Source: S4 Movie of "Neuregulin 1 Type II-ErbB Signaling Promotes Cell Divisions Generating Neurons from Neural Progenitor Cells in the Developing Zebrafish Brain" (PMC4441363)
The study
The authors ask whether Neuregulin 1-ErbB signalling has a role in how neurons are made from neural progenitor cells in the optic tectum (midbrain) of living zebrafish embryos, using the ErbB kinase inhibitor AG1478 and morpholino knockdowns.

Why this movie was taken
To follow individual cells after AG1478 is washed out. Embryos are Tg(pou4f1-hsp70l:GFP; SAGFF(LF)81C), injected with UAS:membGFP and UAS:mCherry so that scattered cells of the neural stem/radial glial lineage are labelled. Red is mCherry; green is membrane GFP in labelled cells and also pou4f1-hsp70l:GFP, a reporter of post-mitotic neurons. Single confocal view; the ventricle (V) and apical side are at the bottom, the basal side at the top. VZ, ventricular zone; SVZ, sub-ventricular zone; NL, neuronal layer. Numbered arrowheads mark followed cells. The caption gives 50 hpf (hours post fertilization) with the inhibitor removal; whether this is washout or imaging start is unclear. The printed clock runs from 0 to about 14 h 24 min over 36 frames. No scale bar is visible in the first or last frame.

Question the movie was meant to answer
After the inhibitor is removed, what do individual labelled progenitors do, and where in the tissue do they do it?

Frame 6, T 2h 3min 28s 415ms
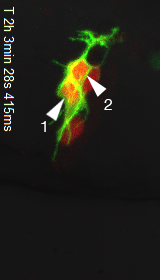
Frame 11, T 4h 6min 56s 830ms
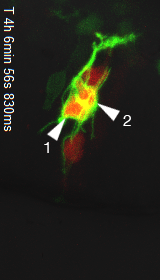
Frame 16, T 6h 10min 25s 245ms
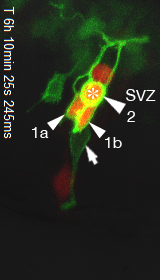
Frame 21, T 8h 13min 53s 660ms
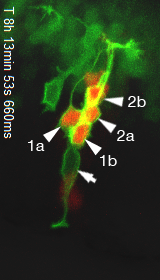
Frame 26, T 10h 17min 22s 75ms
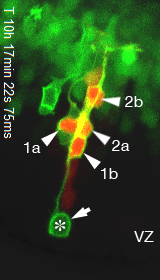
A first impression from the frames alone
A second basal process appears to grow to the existing tuft just before cell 2 divides, and the original stalk thins into 1a's arched process. Frames: in frame 12 one clear stalk links the tuft to the group, passing on one side of the mCherry-positive neighbour. A process on the opposite side is partly visible in frames 11 and 13, has an apparently free basal end in frame 14, and reaches the tuft by frames 15-16, as cell 2 rounds. From frame 17 this newer path is the thick stalk leading to 2b. The older path thins and continues into the arched process of 1a. Inference: the stalk 2b keeps may not be cell 2's original process, as the notes suggested. Cell 2 may have built a new process along a neighbour's track, so that two cells shared one tuft and then exchanged dominance over it. In many neuroepithelia the basal process is inherited through division; pre-mitotic replacement onto an existing attachment would be less expected. A process entering focus is the main alternative.

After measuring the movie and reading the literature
A thin process regrows beside a dividing progenitor
In one living zebrafish midbrain, a thin process grew out beside a progenitor cell and joined an existing tuft within about 50 minutes before that cell was seen rounded for division, but whether the process belonged to that cell or to a newborn neighbour could not be settled.

Neural progenitors are often anchored basally by a long process, and whether it is kept, inherited or rebuilt at division may matter for the daughters. Here two labelled progenitors share one bright basal tuft.

What cannot be tested comes first. There is no z-stack, frames are 25 minutes apart, the cluster is saturated, and this is one event in one inhibitor-washout embryo: 1 of the 2 numbered SVZ mitoses in S4, with none of the three in S5 scorable.

The growth itself is well supported. At frames 8-9 no green runs on the right of the red neighbour. Filaments leave cell 2's right shoulder at frame 10, reach halfway at frame 11, fall back, reach 72% at frame 14 with a free tip, and touch the tuft at frame 15. Thresholds 25 to 60 keep this order, and a displaced path stays empty. The tip is abrupt. The neighbour's thin red process stays in view, which argues against a focus change. Cell 2 is round at frame 16.

Two corrections apply. Green already bridged this side in frames 1-7 and was lost by frame 8, so the link was re-made. And the left stalk in frames 14-16 is a trunk with roots to both 1a and cell 2. By frame 18 the left side is a dim arch to 1a, and the thick stalk to 2b lies on the right route.

Whose process it is remains open. Outgrowth from cell 2's shoulder before cell 1 divides, and the later stalk to 2b, favour cell 2. Against this, the line continues down cell 2's edge towards 1b, that edge is brighter than the upper rim, and the round cell's broad attachment is to the left trunk, with the new line only tangential. The largest advance also coincides with the birth of 1b. I put cell 2 at about 45% and 1b at about 40%. Free filament ends number 10-24 per frame without a rise before mitosis, so the timing may be chance.

I found no mention in the paper. Fig 3E omits the free-tip frame and swaps 2a and 2b relative to the movie; Fig 1 and S4 Fig do not resolve such processes.

Regrowth by daughters after division is known in human neuroepithelium, and dividing intermediate progenitors are described as multipolar. Only pre-mitotic regrowth with an older link kept would be new, and here that is a possibility, not a result.

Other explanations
1. The process is 1b's (or cell 1's), running along cell 2's right edge. For: the advance f13 to f15 coincides with the birth of 1a and 1b; the line continues down cell 2's edge towards 1b; the bright edge and tangential contact in f14-16; regrowth by daughters is known elsewhere. Against: outgrowths at cell 2's shoulder precede cell 1's division; the later stalk leads to 2b, though it may be a bundle. About 40%.
2. A standing process enters focus. For: no z-stack; the cluster moves; green was on this side in f1-7 and vanished. Against: it lengthens from its base with an abrupt tip; the red neighbour and its thin process stay in view in f8-13. About 10%.
3. The mCherry neighbour's own process. Against: that one is red without green in f8-13 and is a separate line in f14. About 5%.
4. Ordinary filopodial turnover that met the tuft by chance. This concerns timing and is compatible with 1 or with the best explanation; 10-24 free ends per frame without a pre-mitotic rise favour it. Not excluded.
5. Thinning of the left stalk by bleaching. Against: the right stalk stays at 169-200 in f18-20. The change may be processes bundling to the right, not an exchange of dominance; not excluded.

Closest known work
Nearest: PMC5290330 (opened). Human neuroepithelial cells retract the basal process at mitosis (40/40) and both daughters regrow one with a growth cone, often in a new position. Same: a process regrown basally by a tip. Differs: there it follows an apical division. If the process here is 1b's, this is essentially the same kind of event in an SVZ daughter; only if it is cell 2's is regrowth before division, with an older link kept, left as new.
PMC6710321 (review, opened): basal radial glia keep the process in mitosis; apical radial glial daughters can regrow it.
PMC4231986 (review, opened): multipolar cells, including dividing intermediate progenitors, extend and retract processes; no re-attachment to a tuft before mitosis in the passages returned.
PMC7892903 (review, opened): delamination and apical endfoot regeneration.
PMC5356445 (opened): zebrafish non-apical progenitors; returned passages describe no such dynamics.

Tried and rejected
Ownership by in-plane rim brightness: undecided, and it removed my earlier argument that no line overlies the round cell. Red signal along the new process as a second channel: 12.7 below and 10.1 above the f14 tip, too faint to decide, and not a confirmation of the green tip. Free-end counts as a test of pre-mitotic timing: no rise. A wholly new side: rejected, because of the right-hand link in f1-7. 'Along a neighbour's track': only partly right, since it passes the neighbour's outer flank and is separate from its thin red process in f14. Washout effect: cannot be tested here. Ten literature searches found no paper describing pre-mitotic regrowth onto a kept attachment.

